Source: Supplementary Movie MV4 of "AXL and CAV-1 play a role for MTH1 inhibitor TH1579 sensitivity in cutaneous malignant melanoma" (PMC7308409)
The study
The authors test TH1579, an inhibitor of MTH1 (an enzyme that clears oxidised nucleotides), on human cutaneous melanoma cells, including the BRAF-mutant line A375 and A375VR4, a vemurafenib-resistant line derived from it.

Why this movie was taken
MV1 to MV4 belong to a time-lapse experiment following division and cell fate in A375 and A375VR4 cultures, with TH1579 used at 250 or 500 nM. The cells stably express histone H2B-GFP, which labels chromatin, shown here in greyscale; the cytoplasm is not labelled. It is a single field of cultured cells. The clock at top left runs from 00:00 to 24:00, read as hours:minutes; with 145 frames this gives about 10 min per frame. No scale bar is visible. The caption names neither line nor treatment: from the order of the movies this is probably A375VR4 with TH1579, but the line, treatment and dose are unsure.

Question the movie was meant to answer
How do these cells go through mitosis under the condition filmed, how long does it take, and what becomes of each cell and its nucleus?

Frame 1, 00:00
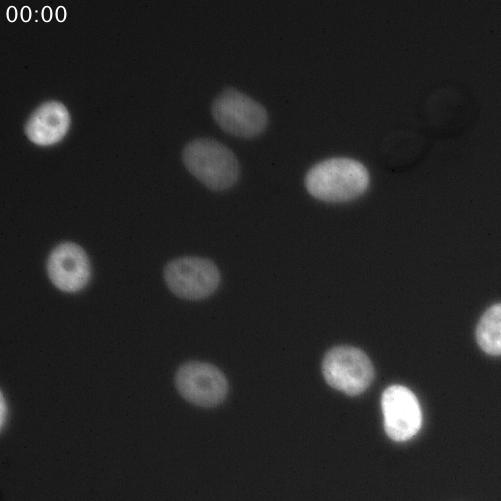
Melanoma cells dividing in culture are being followed through their chromatin, which H2B-GFP marks because the tagged histone is built into nucleosomes. In a normal cycle, chromatin condenses in prophase, the nuclear envelope breaks down, and chromosomes attach to spindle microtubules and align. The spindle assembly checkpoint holds back the anaphase-promoting complex until every kinetochore is attached; then sister chromatids separate and two nuclei re-form, in many human lines within about an hour. TH1579 inhibits MTH1, so oxidised nucleotides could reach DNA, and other work reports that it also disturbs microtubules. If the drug is present here, mitosis could stall and end in death, in faulty division, or in slippage back to interphase without division.

At the start every labelled cell is in interphase: nine whole nuclei and two cut by the field edge are smooth ovals with decondensed chromatin and no mitotic figures. Several contain dark, H2B-poor holes, most likely nucleoli, which normally disassemble at mitotic entry. None is obviously fragmented or multilobed, so there is no visible legacy of failed division. Brightness differs widely between cells, probably mainly reflecting reporter expression, so it cannot be read as DNA content. Neighbouring nuclei of matching brightness, such as the dim upper pair, may be sisters.

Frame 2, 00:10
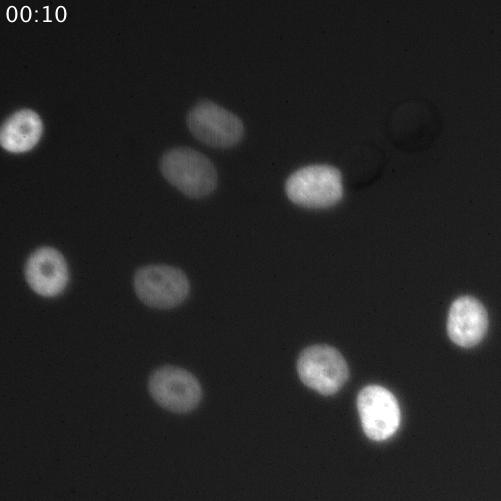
No cell has entered mitosis in these ten minutes. All ten nuclei now in view keep smooth outlines and decondensed chromatin, and most still show H2B-poor nucleolar holes, so there is no sign of Cdk1-driven condensation or nuclear envelope breakdown. Nearly all the nuclei moved the same way by a similar amount, which is stage drift rather than migration. The drift brings the nucleus at the right edge fully into view, and the partial one at the left edge is lost.

That newly revealed nucleus has patchy chromatin, but heterochromatin in interphase can look like this, so prophase cannot be inferred yet. The bright nucleus beside two faint round bodies now has a flattened, blunt end facing one of them. These bodies moved further than the nuclei, so they are probably loosely attached unlabelled cells or debris. One may be pressing on the nucleus, or simply shadowing its edge.

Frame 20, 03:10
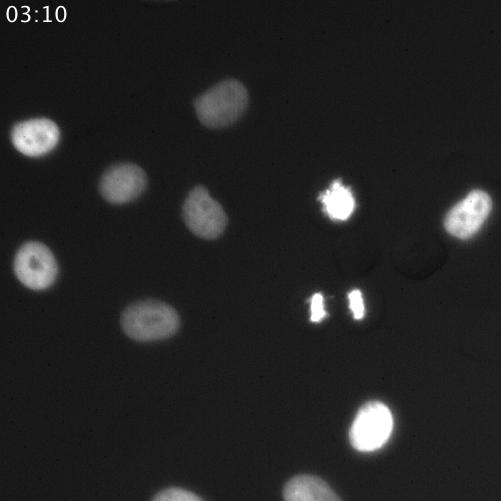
Two cells have entered mitosis, and one has already separated its chromosomes. The nucleus beside the unlabelled bodies and the one below it were both still smooth and decondensed at 02:10. By 02:40 each had become a compact, spiky chromosome cluster, brighter because condensation packs the H2B more densely. By 03:10 the lower cell is in anaphase, with two narrow, parallel, similar chromatin masses. So it went from interphase-like chromatin to segregation in under an hour, which implies a working bipolar spindle and a satisfied checkpoint. Small projections from one mass may be trailing chromosome arms, but no chromatin bridge is evident.

The upper cell keeps a single ragged cluster, either still in prometaphase or with its plate seen end-on; 30 minutes' difference is not yet an arrest.

The patchy nucleus near the right edge, if the same cell, still has nucleolar holes, which argues against prophase earlier. The dim upper nucleus became notched and then smoothed again, probably reversible deformation as cells move.

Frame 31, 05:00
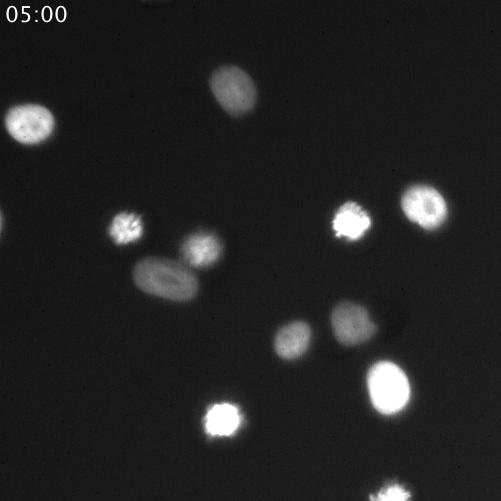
Mitotic cells are now accumulating: five are in view at 05:00, and none that entered in this interval has separated its chromosomes. The upper cell has been condensed since at least 02:40, well over two hours, while its neighbour segregated within an hour of interphase. Its chromatin loosened into shifting clumps around 04:00–04:40, then gathered into a ragged ball. That argues against a stable plate seen end-on and suggests failed alignment, with unattached kinetochores probably keeping the checkpoint active. Spindle-microtubule disturbance would fit, but treatment is unconfirmed.

Two dimmer cells condensed by 03:50 and 04:20; the second is now blurred, so its stage is unclear. A lower cell went from grainy, prophase-like chromatin at 04:00 to a spiky cluster by 04:20, and another is mitotic at the bottom edge. These later entrants are not yet clearly arrested.

The dividing cell's two daughters decondensed into separate nuclei by about 03:50, confirming mitotic exit. One is now larger, dimmer and notched beside an unlabelled body, perhaps from pressure or uneven reassembly.

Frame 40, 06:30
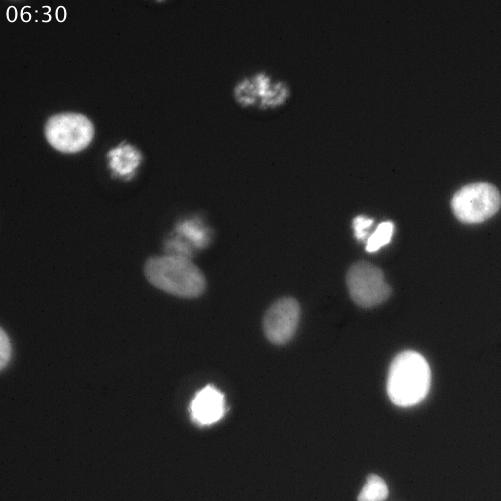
The arrest is now deepening into chromosome disorder in most of the mitotic cells, although one at the field edge has probably got through. The longest-held cell, condensed for about four hours, kept a compact ball until 05:30, broke into uneven lobes at 05:40, and by 06:30 has one dense, smooth mass beside a smaller, clumpy one. The clumps pulled apart, regrouped and separated again, which argues against ordinary anaphase. A multipolar or collapsing spindle, cohesion fatigue or early chromatin compaction before death could each explain it.

The dim uppermost nucleus turned grainy at 05:20 and condensed by 05:30, but an hour later its chromosomes are scattered across a wide, lobed cluster, so entry works and congression is failing so far. The three cells condensed by 03:50–04:20 remain undivided after over two hours; the blurred one now spreads into two lobes, and another moved abruptly, probably because rounded cells adhere weakly.

The bottom-edge cell's spiky cluster, condensed since 04:30, gave way to a smooth bar by 06:00–06:10, about the size of a single anaphase mass from the 03:10 division, and it is already swelling and dimming by 06:30. That looks like one daughter leaving anaphase about an hour and a half after entry, with its sister outside the field; slippage remains possible. The earlier daughters stay in interphase.

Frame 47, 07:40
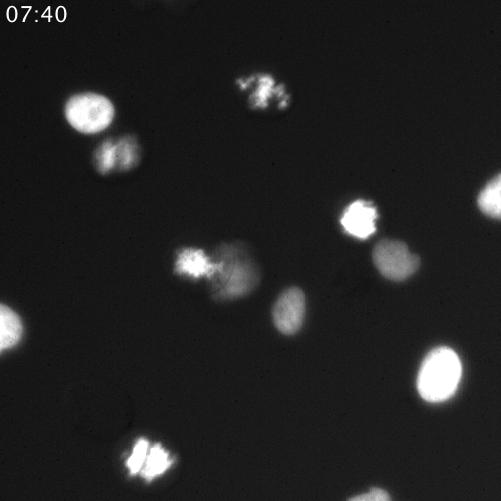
The arrested cells stay in mitosis while their chromosomes are repeatedly rearranged. The longest-held cell, condensed for about five hours, drew its two lobes back into one ragged cluster by 06:40 and has kept it since. This weakens my earlier suggestion of death-related compaction and rules out a completed anaphase; spindle forces probably still act on chromosomes that cannot align stably.

In the uppermost cell, a bright central bar with clumps on both sides appeared by 06:50–07:00, as if some chromosomes reached a plate while others stayed near the poles. Such unaligned chromosomes would keep the checkpoint on, and no anaphase follows.

The lower bright cell, condensed for over three hours, held a ball until 07:20, then opened into two adjoining masses by 07:40. This could be late anaphase or another reversible split. The upper-left mitotic cell also spread into two blurred lobes, its stage unclear.

The central nucleus turned grainy by 07:20 and spiky by 07:40, so it has probably entered mitosis, though overlap with the blurred cell makes identity uncertain.

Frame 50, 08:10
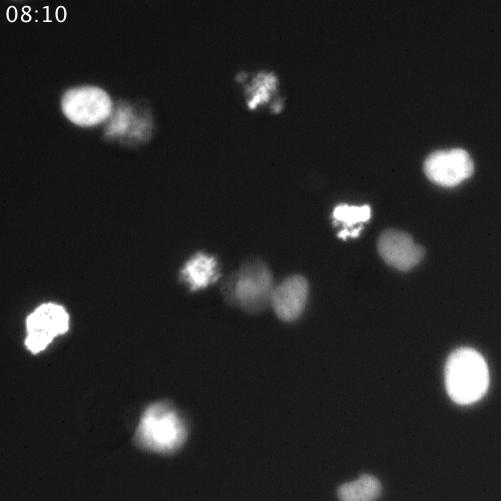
Mitotic entry continues, but the arrested cells still show no clear division. The longest-held cell, condensed for about five and a half hours, has again split into a dense bar and smaller clumps, much as at 06:30. It probably retains some spindle force but cannot align every chromosome. The uppermost cell also keeps outlying clumps beside its bar, and the upper-left cell's two lobes have merged into one diffuse cluster.

The central cell is now clearly in mitosis: its spiky rosette stands apart from the blurred cell, settling the identity doubt. The left-edge nucleus, smooth at 08:00, appears by 08:10 as a compact, lobed mass. If it is the same nucleus, rapid condensation at mitotic entry is likeliest, but death-related compaction remains possible.

The lower bright cell's two masses became one blurred mass by 07:50. They may have rejoined or turned so one overlies the other, so anaphase stays unresolved.

The bottom-edge nucleus is now smooth, dim and bilobed. Its total H2B signal matches that of each daughter from the 03:10 division, whose mother was about as bright as this cell's interphase nucleus and held twice as much in total. So it is more likely one daughter of a divided cell than an undivided nucleus that slipped, though its own starting total was cut by the field edge.

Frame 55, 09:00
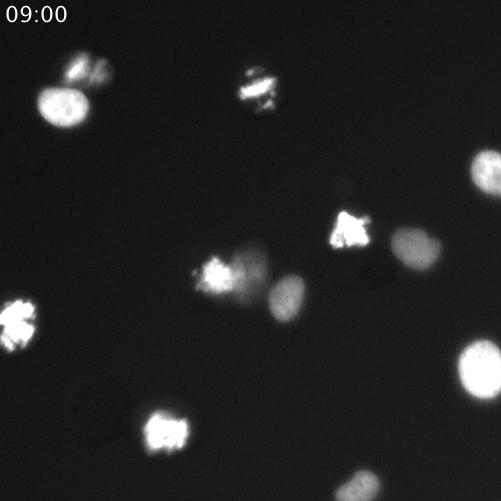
The cells remain blocked before anaphase, and the uppermost one now shows the defect most clearly. Three and a half hours after condensing, its chromosomes form a sharp central bar with separate clumps on both sides. This implies a largely bipolar spindle that aligns most chromosomes but leaves some stranded, probably near the poles. Unattached kinetochores there could keep the checkpoint on.

The left-edge cell turned ragged by 08:20 and opened into irregular chromosome clumps by 08:50, so its compact look at 08:10 was mitotic entry rather than death. The lower bright cell is still one spiky mass after more than four and a half hours, so its earlier two-mass stage was not a completed anaphase.

The longest-held cell, condensed for over six hours, has regathered its bar and clumps into one jagged cluster. The upper-left cell shifted around its interphase neighbour, consistent with weak adhesion, and shows a bar beside a dimmer mass. The central cell has not aligned its chromosomes either.

The bottom-edge nucleus stays smooth, consistent with interphase.

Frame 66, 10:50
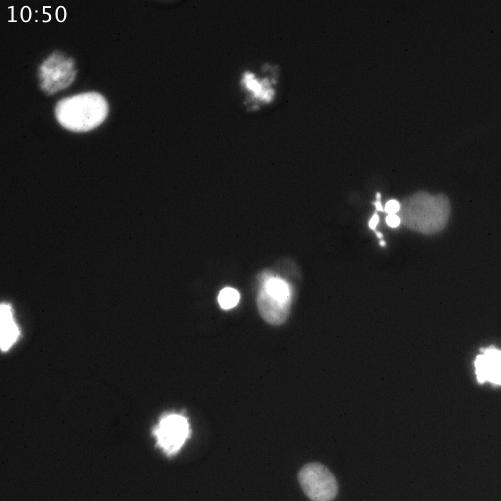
The long arrest is now ending in death. The longest-held cell kept ragged chromosomes until 09:20, then its chromatin compacted into a smooth mass by 09:40, about seven hours after mitotic entry. It split unevenly from 10:00 and by 10:50 has become smooth spheres and a string of small beads. With no anaphase or interphase nucleus in between, this is death in mitosis, most likely apoptotic. In other cells, prolonged arrest erodes Mcl-1 until caspases fire; neither is measured here.

The central cell's clumped chromosomes collapsed into one smooth, dense sphere between 10:30 and 10:50, only about three hours after entry. It too is probably dying, so arrest length alone does not set the outcome.

Cells still enter mitosis: the large right-edge nucleus turned spiky between 09:40 and 10:00. The uppermost cell, past five hours, repeatedly loses and regains its bar, while the lower bright cell has drawn its lobes into one spiky mass. The upper-left cell's chromatin is now rounded and grainy; slippage is possible but unproven.

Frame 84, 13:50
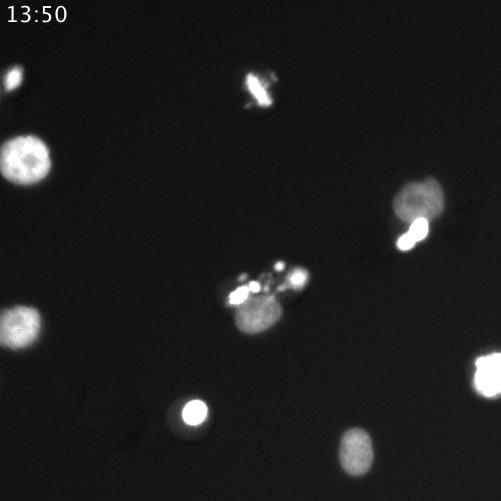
Death in mitosis is now frequent, but it is not the only way out: the upper-left cell has entered anaphase. It had not slipped at 10:50, as I suggested. It formed a bar with stray chromosomes at 11:30–11:50, stayed condensed until 13:30, and at 13:40 shows two separate chromatin masses, almost ten hours after entry. At 13:50 one of them is in view, compact and smooth, with about half the cell's earlier H2B signal, as expected for one set of sister chromatids.

Two more cells have died. The lower bright cell's chromosomes rounded into a smooth mass at 11:00, roughly seven hours after entry, and became a dense sphere by 12:20, much like the first cell to die. The blurred mitotic cell over the central nucleus showed a bar with a separate clump at 11:00–11:10, was grainy again at 11:50, collapsed at 12:00 and broke into scattered beads by 12:20. The neighbouring collapsed sphere has fragmented too. Apoptotic caspase activity would explain both compaction and fragmentation, but it is not measured.

The left-edge cell became a narrow, smooth oval by 11:20 and then a round, decondensed nucleus. This nucleus carries clearly less H2B signal than the mitotic cell did at 08:10, so division with the sister out of view is likelier than slippage.

The uppermost cell, past eight hours, lost its bar and rebuilt it with fewer strays, so its spindle still works. The right-edge cell remains condensed, and the bright upper-left nucleus stays in interphase.

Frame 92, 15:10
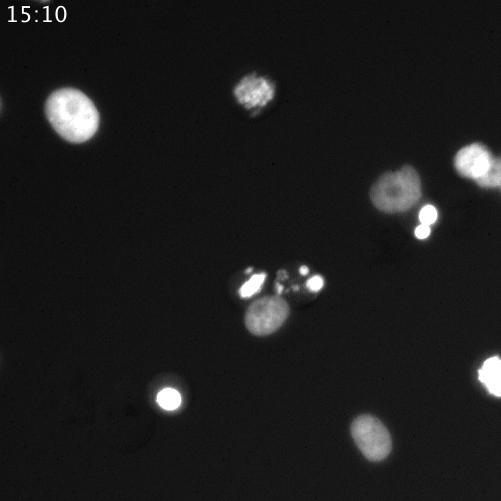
The upper-left cell has left mitosis: the two masses that separated at 13:40 were smooth, dimmer bodies side by side by 14:00–14:10, so both sets of chromosomes decondensed into nuclei after an arrest of almost ten hours. They sit close together at the field edge and pass out of view, so whether the cell itself divided cannot be judged.

The uppermost cell is now the longest-held one, condensed for over nine and a half hours. It kept a bar with stray clumps until 14:40, tilting and shortening on the way, then showed a round, granular cluster from 14:50. The plate may have turned face-on, or its chromosomes may have scattered through spindle failure or cohesion fatigue. The separate grains argue against slippage or death so far. The right-edge cell, mitotic for about five hours, opened into clumps by 14:20 and then regathered, so it too has not segregated.

The dead cells remain dead: the first has resolved into two dense spheres, and the central remains stay compact and fragmented.

The decondensed left-edge nucleus left view by 14:40. The remaining tracked nuclei stay in interphase; the bright one migrated inward, keeping its nucleolar hole.

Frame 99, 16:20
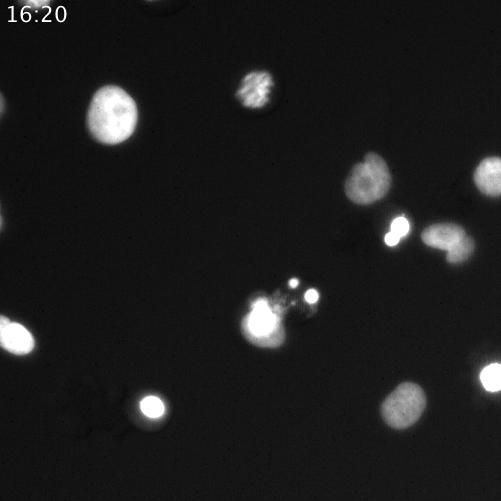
The block now appears to have claimed another cell. The right-edge cell kept a ragged chromosome outline until at least 16:00, then its visible chromatin rounded into a smooth, dense mass by 16:20, over six hours after entry. The earlier deaths began with the same collapse, so death in mitosis is likely, though the field edge cuts the cell.

The uppermost cell, condensed for nearly eleven hours, still shows separate, rod-like chromosomes that rearrange between frames and do not rebuild the sharp bar. A stable face-on plate now seems less likely than lost alignment, and slippage remains unsupported.

The elongated central remnant shifted onto the neighbouring interphase nucleus and looks rounder by 16:20. It probably lies above that cell; engulfment cannot be judged without a membrane marker.

Two overlapping nuclear shapes at the right edge moved apart, revealing one round and one deeply lobed. The lobed one resolves into a brighter body partly over a dimmer one, so it is probably two nuclei lying together, from one cell or two; its history is out of view. A bright, smooth nucleus with a side lobe entered at the left edge, possibly a daughter of the departed left-edge cell.

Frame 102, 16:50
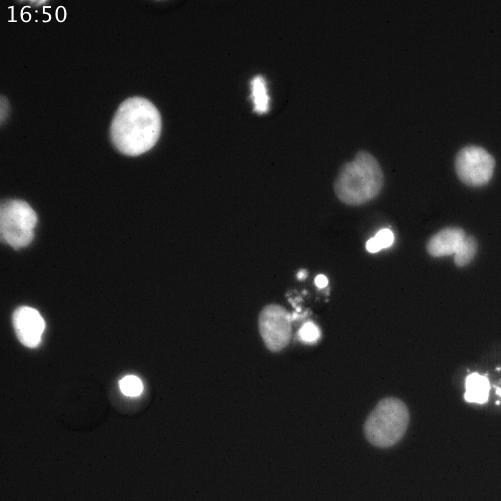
The uppermost cell still has a working bipolar spindle after more than eleven hours in mitosis. Its round, granular chromosomes narrowed by 16:40 into a sharp bar at 16:50, with no obvious stray clumps beside it. This corrects my view that alignment had probably been lost: either a face-on plate turned edge-on, or scattered chromosomes re-congressed. Sister chromatids have not separated, so the checkpoint is probably still on, perhaps because of unstable attachments this chromatin label cannot reveal.

The right-edge cell is now clearly dying without division. At 16:30 its chromatin was a smooth sphere with small separate beads beside it, and the sphere itself became lumpy by 16:50, consistent with apoptotic fragmentation following collapse.

The central dead remnant slid off the neighbouring interphase nucleus by 16:40, leaving that nucleus smooth and intact. This favours simple overlap over engulfment. At the left edge, the bright nucleus and a newly arriving neighbour are both decondensed with notched outlines, possibly from faulty mitotic exit, but their histories are uncertain.

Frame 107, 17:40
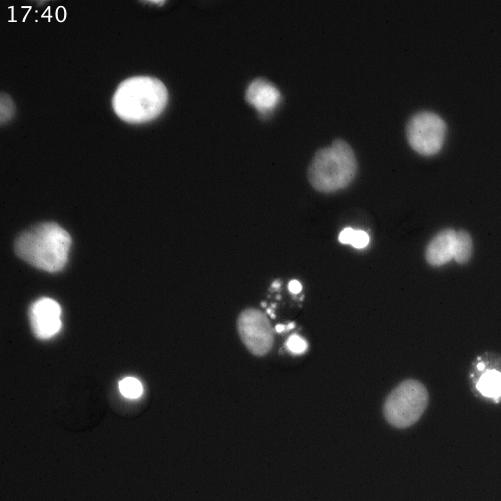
The uppermost cell has finally escaped its block by entering anaphase, about eleven and a half hours after condensing. Its bar split by 17:00 into two ragged chromatin masses, which lay further apart by 17:10 and then matched in area and in H2B signal to within about 3%. The compact plate at 16:50 was therefore probably the last step before release, so my inference that the checkpoint was still on was probably wrong, or true only for minutes. This is the second long arrest to end in anaphase, after the upper-left cell's. The chromatin was shared almost equally, although an error of one or two chromosomes would not show.

Completed division is less certain. The masses dimmed and blurred by 17:20, consistent with decondensation, then appeared as one body at 17:30 and a rounded mass with a fainter extension at 17:40. Daughters may overlap in depth, or cytokinesis may have failed and brought both nuclei together; no membrane marker distinguishes these.

The right-edge cell has shed more chromatin beads around its dense mass, supporting apoptotic death. The large left-edge nucleus, now fully visible, keeps changing outline but stays decondensed.

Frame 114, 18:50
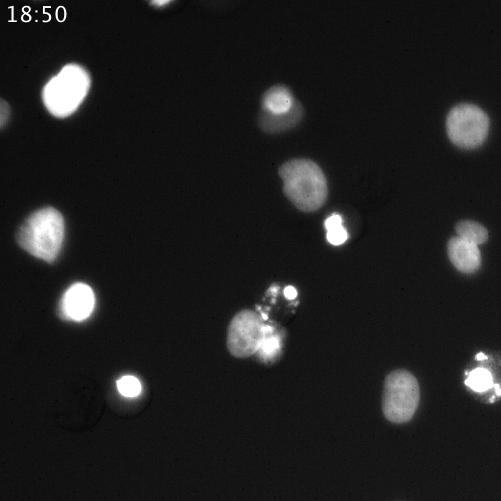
The uppermost cell has completed mitotic exit, and its chromatin has re-formed as two smooth, decondensed nuclei. By 17:50 two overlapping bodies were distinguishable; by 18:50 one is small and bright, with a probable nucleolar hole, while the other is broader and dimmer. Overlap and uneven spreading could explain that contrast, so unequal chromosome inheritance cannot be inferred. Staying together for an hour makes a binucleate cell from failed cytokinesis plausible, but stacked daughters remain possible without a membrane marker.

The bright upper-left nucleus migrated outward with a clear nucleolar hole until 18:30, then became smaller, indented and uniformly bright by 18:50. It may be rounding toward mitosis, though saturation could hide the hole and no chromosomes are resolved.

The lobed pair near the right edge turned together and now looks more like two nuclei, possibly sharing one cell. The dead cells remain fragmented, and no long-arrested mitosis is left in view.

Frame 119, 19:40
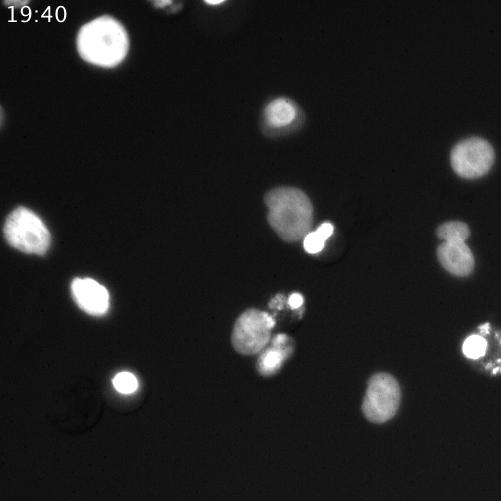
No cell in view enters mitosis over this interval, so surviving nuclei stay in interphase while the dead cells break down further. The bright upper-left nucleus spread again by 19:00 and, after some changes of outline, is large and round with a nucleolar hole at 19:40. This corrects my suggestion that it was rounding toward mitosis; it was probably reversible nuclear deformation during migration.

The uppermost cell's two nuclei have stayed overlapped and moved together for over two and a half hours since anaphase. This strengthens the case for one binucleate cell after failed cytokinesis, though no membrane marker can confirm it. The lobed pair near the right edge also turns as a unit.

In the right-edge dying cell, the ragged main mass rounded into a smooth sphere by 19:20, with beads now spread separately beside it, as in late apoptosis.

The large left-edge nucleus looks more mottled at 19:40, but one frame cannot establish prophase. Its bright neighbour is too saturated to stage.

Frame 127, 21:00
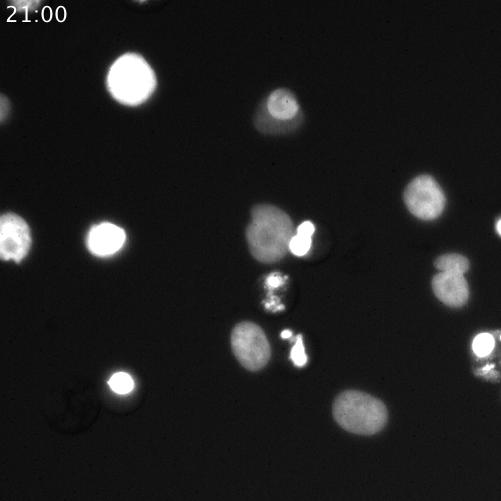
The living cells remain in interphase while the products of failed mitosis keep breaking down. The bright upper-left nucleus is the one to watch: it held a nucleolar hole until 20:20, then from 20:30 to 21:00 stayed round and uniformly bright. Approaching mitosis is possible, but the same look reversed earlier, and saturation hides any chromosomes. The large left-edge nucleus again shows clear nucleolar holes, so its mottling at 19:40 was probably not prophase.

Among the central dead cells, the remnants slid off the interphase nucleus by 21:00, leaving it smooth and whole; its bright patches were therefore overlying debris. One remnant has contracted into a dense elongated body with a separate bead, as expected for late apoptotic chromatin.

The uppermost cell's two nuclei remain overlapped nearly four hours after anaphase, the brighter one now with distinct nucleolus-like holes. Interphase is established, and failed cytokinesis remains likely. The lobed pair also stays joined while moving.

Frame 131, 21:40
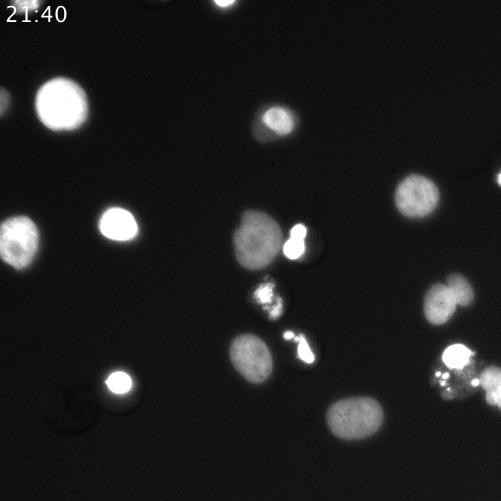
The surviving cells stay in interphase and keep migrating, and no new mitosis begins among the tracked nuclei. The bright upper-left nucleus showed a clear nucleolar hole at 21:20 while moving outward, so its uniform look around 21:00 was not mitotic entry. It looks uniform again at 21:40, probably because rounding thickens the nucleus and saturates the H2B signal.

The right-edge dead cell has been carried inward, exposing its whole remains: one dense chromatin mass and a scatter of small beads, the expected end of apoptotic fragmentation. A lobed nucleus follows it into view, so that neighbour may be pushing or dragging the corpse as it migrates. The lobes could mark faulty mitotic exit, but its history is unseen.

The paired nuclei below the right-hand round nucleus pivoted around each other, with a deep cleft between them yet no separation, which fits two nuclei sharing one cell. The uppermost cell's two nuclei also shifted while remaining overlapped, more than four and a half hours after anaphase.

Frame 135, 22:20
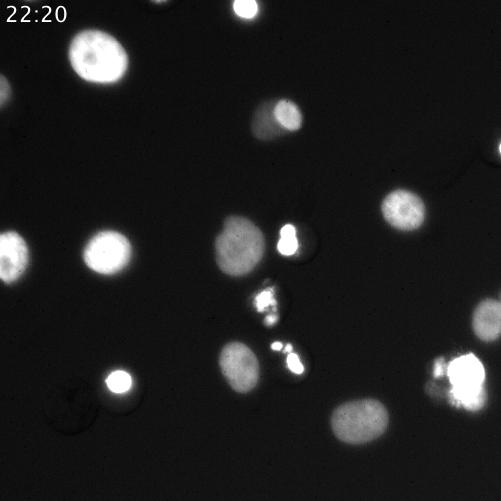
The surviving interphase cells keep migrating and reshaping their nuclei, while a living cell and a corpse come together at the right. The bright upper-left nucleus spread again by 21:50 and holds a nucleolar hole through 22:20, confirming that its uniform look at 21:40 was reversible rounding. Its bright neighbour also widened and dimmed until chromatin texture showed, so its compactness was probably rounding too, not condensation or death.

The lobed nucleus at the right edge moved onto the apoptotic remains by 22:00, and by 22:20 the two form one very bright, ragged mass. Overlapping H2B signal is the simplest explanation; mitotic entry or collapse of that nucleus could be hidden by saturation.

The paired nuclei beside it moved out together, one now mostly beyond the edge. The uppermost cell's two nuclei overlap less but stay in contact over five hours after anaphase, still compatible with one binucleate cell. The elongated central remnant has broken into further separate beads, continuing apoptotic breakdown.

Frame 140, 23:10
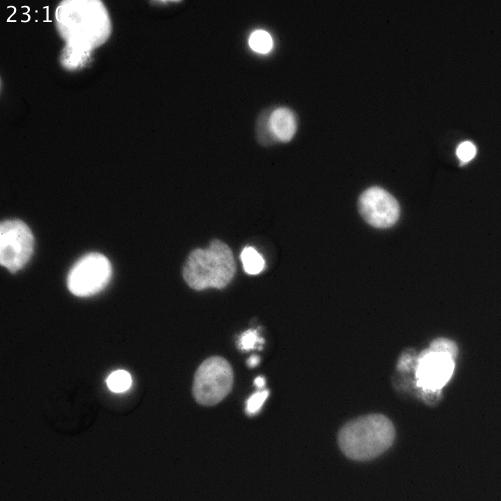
One more living cell may now be preparing to divide: the dim central nucleus, smooth until 23:00, became coarsely grainy and deeply notched by 23:10. Earlier cells looked like this shortly before chromosomes appeared, so prophase is plausible, but nuclear folding beside the adjoining corpse could look similar in a single frame. This nucleus is the larger, notched daughter of the prompt 03:10 division, so it would be re-entering mitosis about 20 hours after its own birth, beside the remains of the first cell that died. The two spheres of that corpse have merged into one outline, probably because it turned.

The bright upper-left nucleus gained a ragged lobe between 23:00 and 23:10. A faint nucleolar hole persists, so another cell's remains drifting over it fits better than sudden mitosis, though nuclear breakdown is possible. At the right, the ragged mass showed several rounded lobes at 22:50, then one dense body among dimmer ones. This supports overlapping or fragmented nuclei over mitosis, without settling whether the lobed nucleus survived.

Two compact, smooth chromatin spheres moved fully into view, probably cells that died elsewhere. The uppermost cell's two nuclei still overlap, six hours after anaphase.

